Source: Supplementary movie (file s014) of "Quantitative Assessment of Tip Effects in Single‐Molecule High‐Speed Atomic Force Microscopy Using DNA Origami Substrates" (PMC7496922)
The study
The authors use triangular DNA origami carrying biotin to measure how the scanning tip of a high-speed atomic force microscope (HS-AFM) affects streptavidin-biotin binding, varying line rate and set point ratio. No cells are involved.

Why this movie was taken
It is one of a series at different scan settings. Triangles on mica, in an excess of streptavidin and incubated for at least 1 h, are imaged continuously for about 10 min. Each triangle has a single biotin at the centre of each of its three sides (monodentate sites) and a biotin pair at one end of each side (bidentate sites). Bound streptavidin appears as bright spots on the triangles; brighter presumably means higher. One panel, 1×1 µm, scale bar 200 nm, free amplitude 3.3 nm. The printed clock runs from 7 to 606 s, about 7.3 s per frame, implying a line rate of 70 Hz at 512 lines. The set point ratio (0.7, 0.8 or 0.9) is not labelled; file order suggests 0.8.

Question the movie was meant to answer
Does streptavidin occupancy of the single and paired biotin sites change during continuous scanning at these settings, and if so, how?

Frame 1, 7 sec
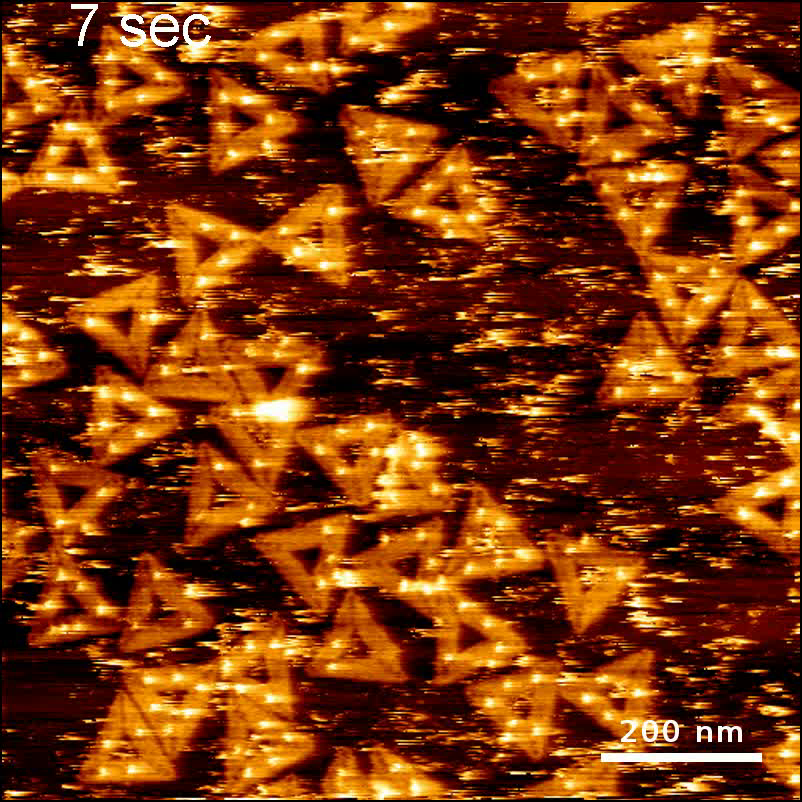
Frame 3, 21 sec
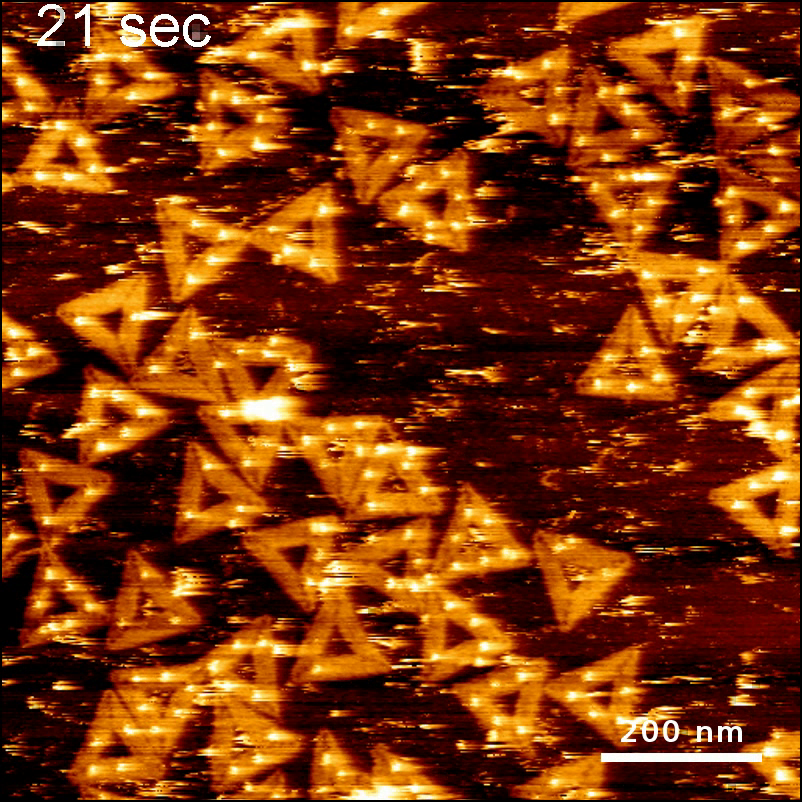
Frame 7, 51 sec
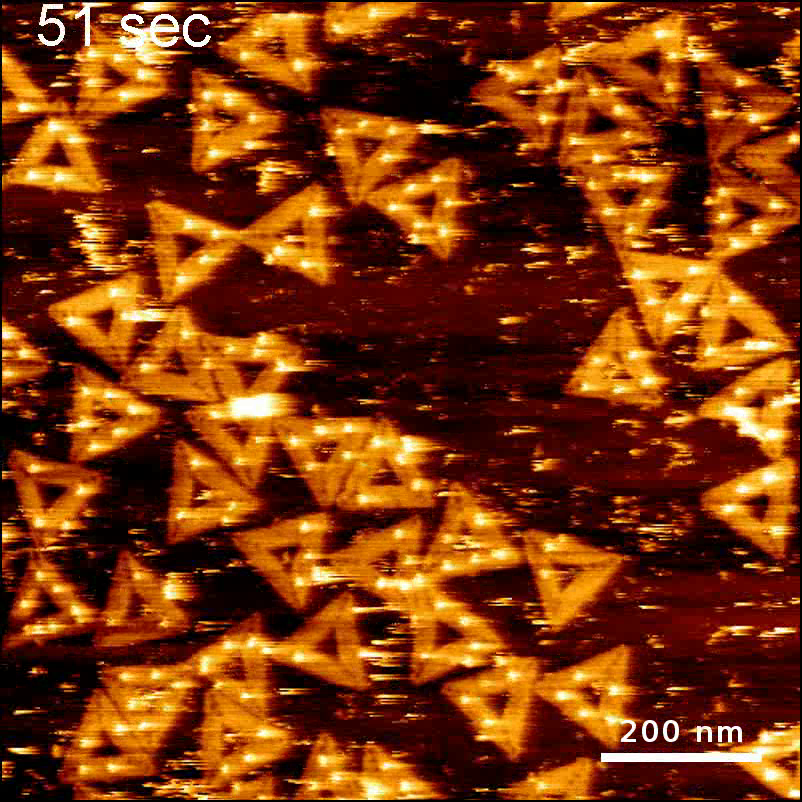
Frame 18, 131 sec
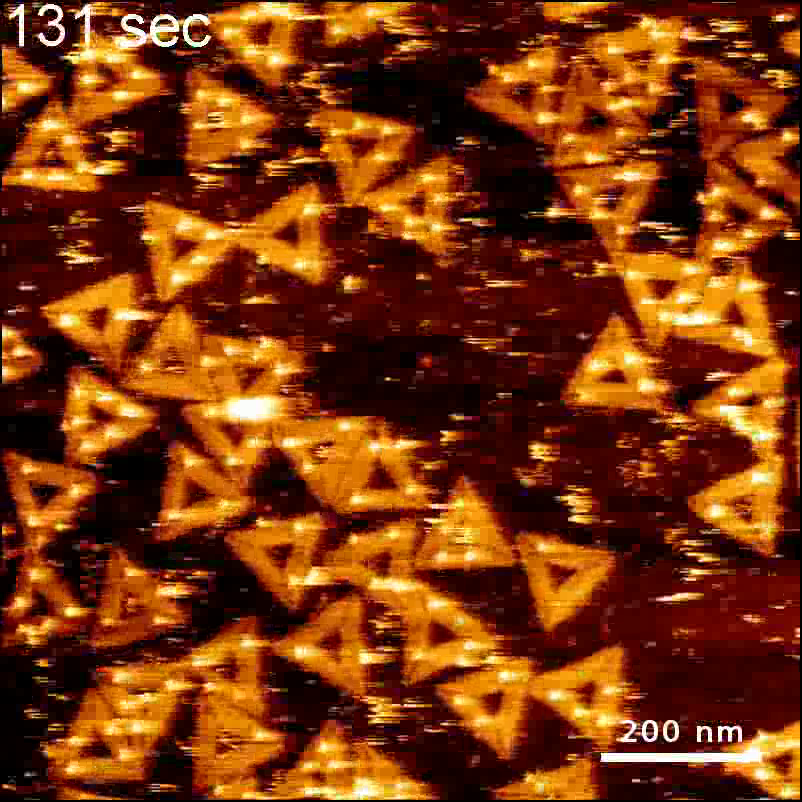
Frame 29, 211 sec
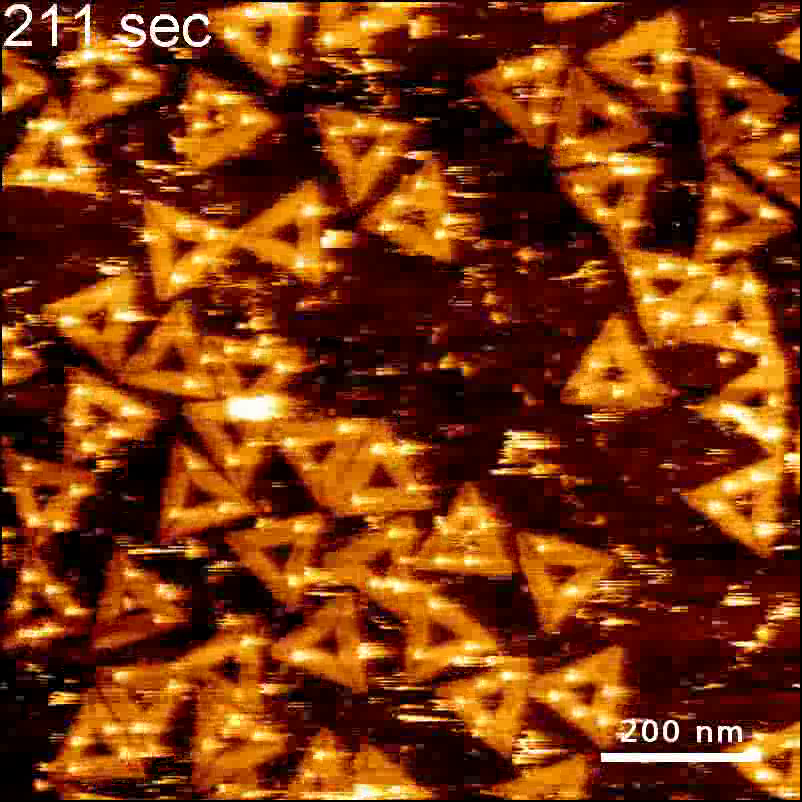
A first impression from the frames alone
Face-dependent access: single biotins on other-face-up triangles look bare while their paired sites are filled. Seen in frames and scored in the notes: mirror-pattern triangles hold almost no streptavidin at mid-side sites but are well filled at end sites. The one mirrored origami that arrives during the movie carries all six proteins, loses two singly bound ones and regains neither by 606 s. Inference: the single biotin may point toward mica on this face, so protein bound in solution can stay but cannot be replaced after adsorption. If so, pooled single-site occupancy mixes tip loss with a geometric block, and excluding mirrored triangles would change the apparent monodentate baseline. The number of triangles is small, and handedness is inferred from the spots themselves.

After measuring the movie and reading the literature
Under fast scanning, one origami face rarely refills
In both fast-scanned movies measured, empty single-biotin sites on DNA triangles lying with one face up regained streptavidin about six to nine times less often than on the other face, while in three slower movies both faces carried protein at these sites.

A biotin-carrying DNA triangle can land on mica with either face up, and its off-centre biotins then make one of two mirror patterns. I tracked 45 triangles and folded each into its own frame. The spots form two mirror sets, and paired sites alone separate the faces.

The observation holds. On the minority face (R) pairs are nearly full at the start (31/33) but singles are not (9/33, against 62/84 on L; p = 0.00015). By the end R singles are at background (2/30). The one origami that lands from solution at frames 39-40 carries six proteins, loses two single ones and regains neither.

The explanation needs changing. The reader proposed that nothing can bind after adsorption. But the origami were adsorbed and washed before streptavidin was added, and R singles are filled late at 10 Hz (45/60) and 30 Hz (34/48). In the other 70 Hz movie, s019, R starts at 43/69 and falls to 11/72 while L goes from 16/24 to 14/27. That decline from high occupancy is seen in this one movie; the present one starts already low, and earlier scanning is only assumed.

In 2 of 2 movies at 70 Hz, empty singles refill about nine-fold and six-fold more slowly on R, with non-overlapping bootstrap intervals. R pairs stay filled, and filled singles are equally bright on both faces.

Several measurements do not help. At 30 Hz (s015) R refilling is not lower, and in the other two slow movies the intervals overlap, so 0 of 3 slow movies shows a clear refill difference. In s009 apparent loss is higher on R. Losses look equal at 70 Hz, but rest on few events and would miss rebinding within a frame.

The cause is untested. I favour a single biotin whose tether starts on the mica side and reaches the protein slowly. The paper's tip-altered spacer, acting more on one face, fits the 30 Hz result at least as well.

The paper pools five chosen triangles and its text never mentions the face. Its nearest statement is a single site that does not refill (Figure 1b); what is new is the split by face. Figure S3 identifies this field as set point 0.9. Figures 2, 3, 5 and most supplementary plots were not viewed. The reported 65% versus 35% might partly reflect which faces were chosen, but I did not identify the authors' triangles.

Searches found no report; a 2013 threading paper that I recall could not be opened. A decisive test is an independent face marker, scanning at 10 then 70 Hz, then an hour's rest to see whether R refills.

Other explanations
1. Strict geometric block after adsorption (the reader's reading). Predicts bare R singles in every movie, since protein was added after adsorption. Against: filled R singles in s002, s015, s009 and at the start of s019. For: R refill in s014 is at noise. About 0.03.

2. Tip-altered tether: after rupture the spacer snaps back and hides the biotin (the paper's idea), more so on one face. Predicts low R refill only under strong tip action, which fits s015 better than my mechanism does. Not separable here; it shares the refill claim with my account. About 0.3 as the cause.

3. Faster tip loss on R. For: s009 loss rates; hidden rebinding on L. Against: loss intervals overlap in both 70 Hz movies, and it does not by itself give fewer refills. About 0.2 as the main reason.

4. Circular face assignment. Against: pair-only assignment, bimodal; R singles appear at the mirrored positions in slow movies. About 0.02.

5. R single-site protein too low to score. Against: filled R singles are as bright as L (91 vs 84 in s014, 66 vs 59 in s019). About 0.02.

6. Missing biotin staples, or a local difference between samples. Cannot produce 43/69 to 11/72 within s019. About 0.03.

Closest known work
Nearest opened: PMC7496922 (the source). Same assay and data; tip-driven loss and a single site that does not refill, pooled over faces. Left as new: the split by face.

PMC11475364 (passages opened): fast AFM of streptavidin on origami, protein added after adsorption for the fast series; binding fluctuates and depends on linker. The passages read do not compare faces.

PMC12257290 (passage opened): bidentate sites used as markers of 'orientation and adsorption geometry'; supports reading the face from pairs. No face-dependent refilling in the passage returned.

PMC8399889 (passages opened): nothing relevant to face returned.

PMC12643347 (abstract opening only): landing bias of chiral origami on mica.

Recalled, not found by search and not opened: Wu et al., JACS 2013, 'Molecular threading and tunable molecular recognition on DNA origami nanostructures', which as I remember shows tethered biotin passing through the sheet. If so, face-dependent access is a known kind of effect and only its expression under scanning would be new. A lead, not a test.

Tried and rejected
Strict block: rejected by the slow movies and the methods order. Circular handedness: pair-only assignment. Low-contrast protein: brightness. Noise: null positions give 0.06-0.15 occupancy at 70 Hz. s008 not scored (5 tracks; its three cleanest, all R, carry single-site protein). A first script failed on a missing module.

Analyst choices: triangles in stacks, under blobs or labels were excluded by eye from montages, without blinding to face. For s019, a check had no exclusions and a check had eight; R late occupancy 0.15 and 0.12 agree. Triangle 37 in s014 (R, three singles filled early) is in a check but excluded; early R is 9/33 with it and 6/30 without it.

Limits: display-scaled, compressed video; one movie per condition; sample and field not varied independently of setting; rates depend on thresholds 18/38 and a 3-frame median, so they are comparative only; events within a frame are missed.

